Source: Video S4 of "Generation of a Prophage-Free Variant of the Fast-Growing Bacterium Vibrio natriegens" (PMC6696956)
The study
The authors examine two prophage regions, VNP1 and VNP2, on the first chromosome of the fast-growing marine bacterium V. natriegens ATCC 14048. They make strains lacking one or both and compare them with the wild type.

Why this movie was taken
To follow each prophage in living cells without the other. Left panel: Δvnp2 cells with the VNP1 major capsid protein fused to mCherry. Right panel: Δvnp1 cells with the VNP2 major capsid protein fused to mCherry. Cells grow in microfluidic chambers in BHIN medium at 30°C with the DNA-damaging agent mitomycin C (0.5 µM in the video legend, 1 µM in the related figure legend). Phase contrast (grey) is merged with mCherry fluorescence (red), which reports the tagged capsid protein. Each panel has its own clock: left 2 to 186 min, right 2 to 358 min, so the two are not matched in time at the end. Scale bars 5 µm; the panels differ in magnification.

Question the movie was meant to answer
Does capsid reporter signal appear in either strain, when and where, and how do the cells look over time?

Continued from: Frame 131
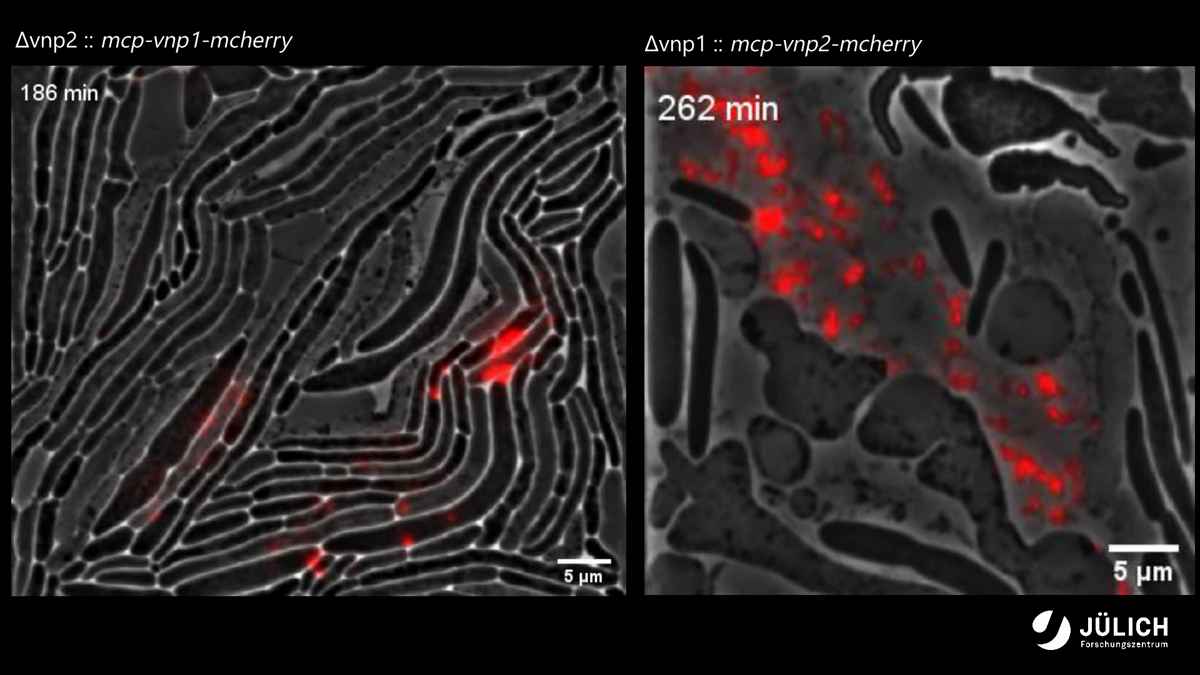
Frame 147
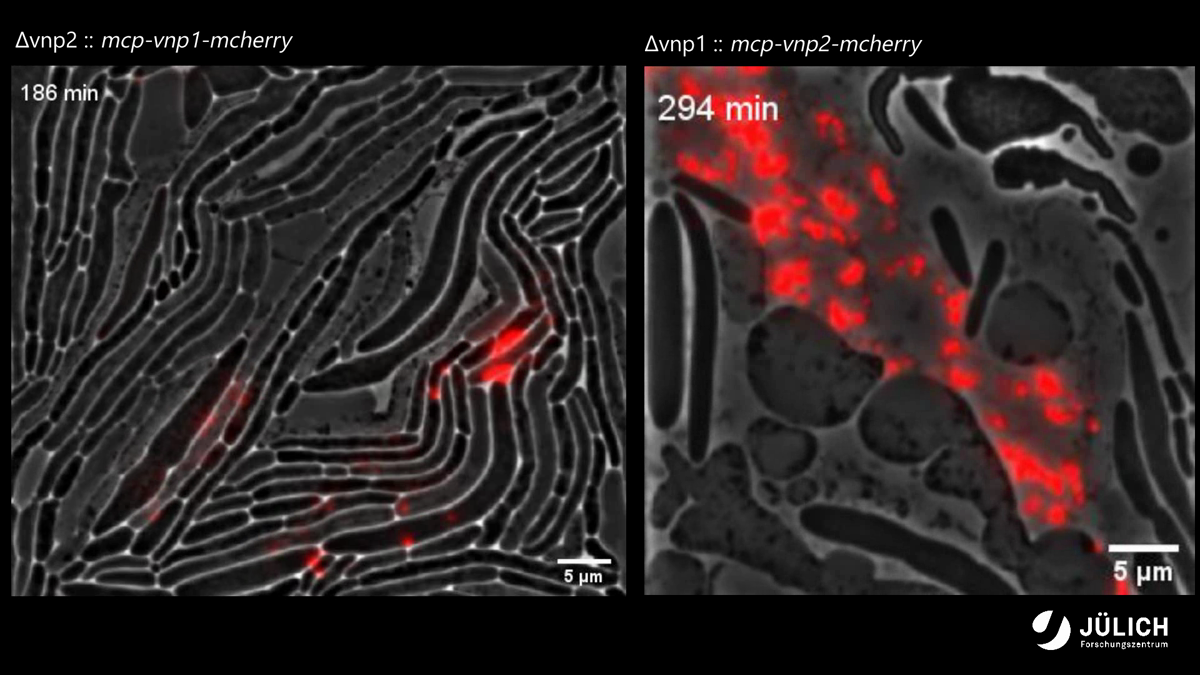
VNP2 capsid production does not visibly spread during these 32 min; the remains of the burst Δvnp1 filaments keep maturing. Their capsid-mCherry clumps hold position and about double in brightness, still rising at 294 min, nearly an hour after the first filament lysed. With no intact host around them, slow fluorophore maturation remains likelier than new synthesis; in *E. coli* mCherry takes about 60 to 80 min to mature (PMC3796512). Brightness now records past expression. Touching rods stay unlabelled and phase-dark, giving no sign of reinfection; they still carry VNP2, whose repressor would probably make them immune.

An unlabelled, lobed cell beside the debris abruptly becomes one smooth, rounded body between 282 and 286 min. Its lobe opens into the main body, so the two probably shared an envelope and cytoplasm, and a weakened wall gave way to membrane tension. It keeps its boundary and dark granules, so this is loss of shape rather than lysis.

Survivors differ. The two short rods in the debris lengthen by only about 2 percent, suggesting growth arrest. A slender filament at the left margin grows from about 17 to 21 µm, and from about 278 min a thin filament at the right margin starts dividing into short rods, so division can resume even this late.

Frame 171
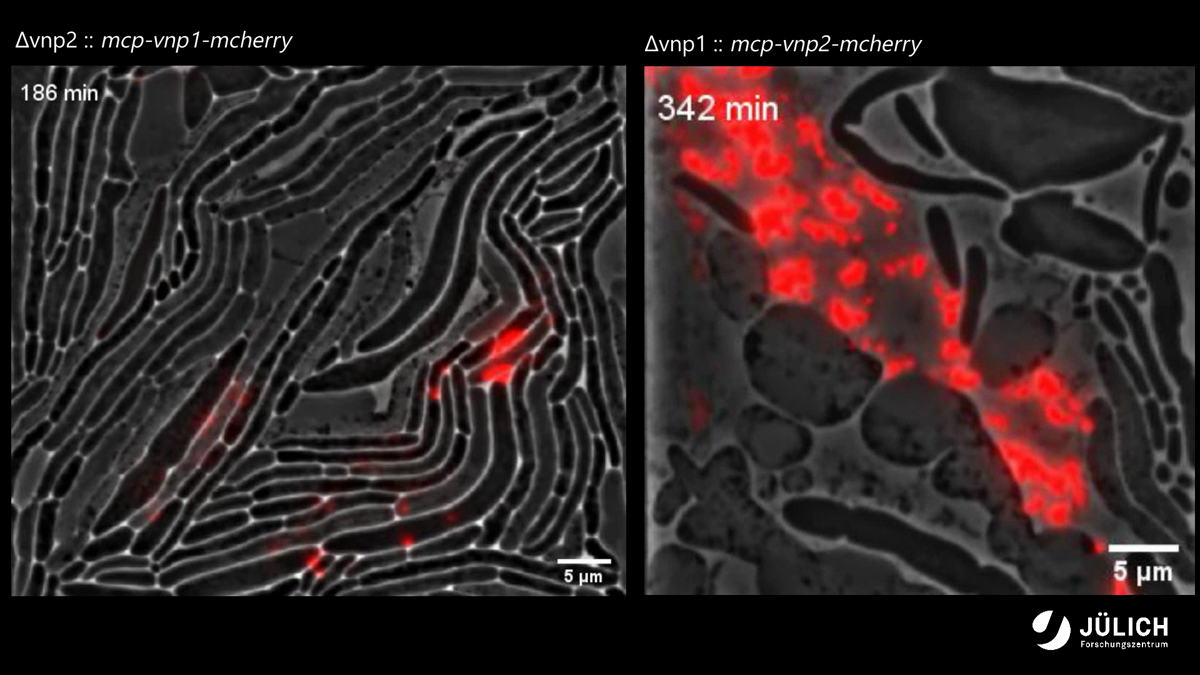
VNP2 enters its late program in a third Δvnp1 cell, which then lyses. The slender filament at the left margin carries a trace of capsid-mCherry near its ends by about 302 min, is clearly labelled there by 314 to 318 min and patchier by 326 min. Its growth slows as capsid appears, from about 21 to 23 µm. By 330 min its body is gone, leaving residue that goes on brightening. Unlike the earlier producers, it had kept a rod shape, so gross swelling is not required for VNP2 expression. Lysis came within 30 min of the first trace, so its dim signal may mean that lysis overtook mCherry maturation. Delayed induction by lingering DNA damage is likelier than infection by the earlier burst, since resident repressor should give immunity, but the movie cannot separate them. The stouter cell beside it fades where it lies between 302 and 306 min, leaving a pale ghost without detectable capsid.

Unlabelled cells elsewhere keep growing: a curved filament lengthens, an enormous cell widens, and at the right margin a thin filament goes on dividing into a chain of short rods and tiny round cells, probably recovering progeny with some minicells. The old capsid clumps stay in place. Death and regrowth therefore coexist.

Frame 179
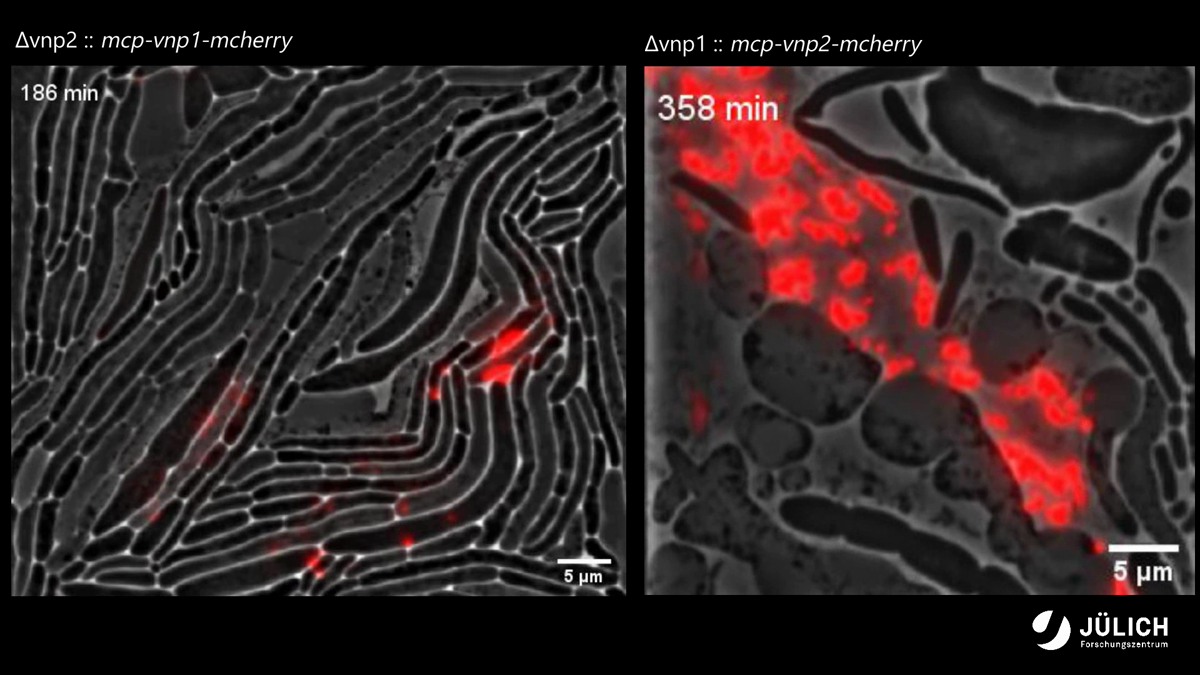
An unlabelled, swollen Δvnp1 cell undergoes an abrupt envelope crisis without lysing. Between 342 and 346 min it shrinks, darkens and gains two phase-bright pockets, which dwindle and nearly vanish by 358 min. Sudden water loss could concentrate its cytoplasm and pull the inner membrane from the wall, as in plasmolysis, with the pockets later refilling or collapsing; internal vacuoles are an alternative. Its enormous neighbour buckles between 354 and 358 min, its smooth outline turning wavy and concave, probably through falling turgor. Near the debris, a pale filament yields a rounded body by 358 min, consistent with a weakened wall.

None of these cells shows VNP2 capsid, and none need involve a phage: in a companion movie, cells lacking both prophages also shrink, darken and gain bright pockets under mitomycin C. No new capsid producer appears, and the old clumps persist beside intact, unlabelled rods. The recordings thus end with each prophage able to make capsid without the other, but in only a few cells; lysis follows that expression, while much of the deformation and death occurs without detectable capsid.

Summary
Each strain is a lysogen carrying one prophage. Mitomycin C damages DNA, and the SOS response probably blocks division and releases prophage repression. Through about 50 min, both strains multiply as phase-dark rods while some cells begin to elongate without dividing. By 94 to 106 min, many are swollen filaments, though some still cut off short rods. A spindle-shaped Δvnp2 filament bursts between 90 and 94 min; its debris carries a trace of VNP1 capsid from 98 min, clear by 110 to 114 min. Capsid appears in a second filament at 110 min and in two cells beyond its tip by 114 to 122 min; all three burst between 126 and 130 min. VNP2 capsid appears in a huge Δvnp1 filament from 186 min and in its neighbour from about 210 min; they burst by 246 and 238 min respectively. A third, slender producer is labelled from about 302 min and gone by 330 min. Capsid residue stays in place and brightens for more than an hour, probably through mCherry maturation. Many unlabelled cells also pale, deform or break down, while some rods stay dark and a right-margin filament resumes division.

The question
Capsid signal appears in both strains, so each prophage can express its capsid gene without the other. The movie answers this clearly for when, where and cell appearance: none at 2 min, VNP1 signal as a trace in debris from 98 min and in intact cells from 110 min (residue at 174 min), and VNP2 signal from 186 min (debris at 262 and 358 min). Signal is seen inside a few filaments or rods and ends as debris after they lyse. It answers only partly whether each prophage completes a productive cycle: lysis follows expression, but infectious particles are not shown. The companion movie supplies a prophage-free control: before crowding, wild-type cells burst under mitomycin C while cells lacking both prophages show no burst. In other work, only a prophage-free strain grew normally in liquid culture with 1 µM mitomycin C (PMC10476420). With one field per strain and no untreated reporter cells, frequency, the timing difference and mitomycin dependence of capsid expression remain uncertain.

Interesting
First, many cells die or become ghosts without detectable capsid (from about 142 min). Prophage-free cells in the companion movie also balloon, pale and break into speckled debris, so DNA damage alone can do this; how much a phage adds is open. I am confident of the deaths and that no prophage is required for such changes. A membrane-integrity dye and holin or endolysin mutants, counted against the prophage-free strain, would measure the phage share.

Second, the first VNP1 producer seems to lyse before its reporter is visible, so capsid-mCherry can lag death and some unlabelled early bursts may be phage lysis. Confidence is moderate: the trace sits exactly in the debris and grows. A faster-maturing reporter would test it. The later VNP1 producers adjoin one another and burst within one 4-min interval; two are probably sisters, which fits an inherited induced state, at low confidence from one cluster. Lineage tracking with an SOS reporter would test that.

Third, swollen Δvnp1 cells lose shape or contract without lysing: filaments darken and relax at 154 to 162 min, a lobed cell rounds at 282 to 286 min, and another shrinks with bright pockets at 342 to 346 min. Prophage-free cells darken with bright pockets too. Weakened walls and sudden water loss are plausible. I am confident of the shape changes, less of the mechanism. Wall labels, membrane and periplasmic markers, and osmotic shifts would separate these.

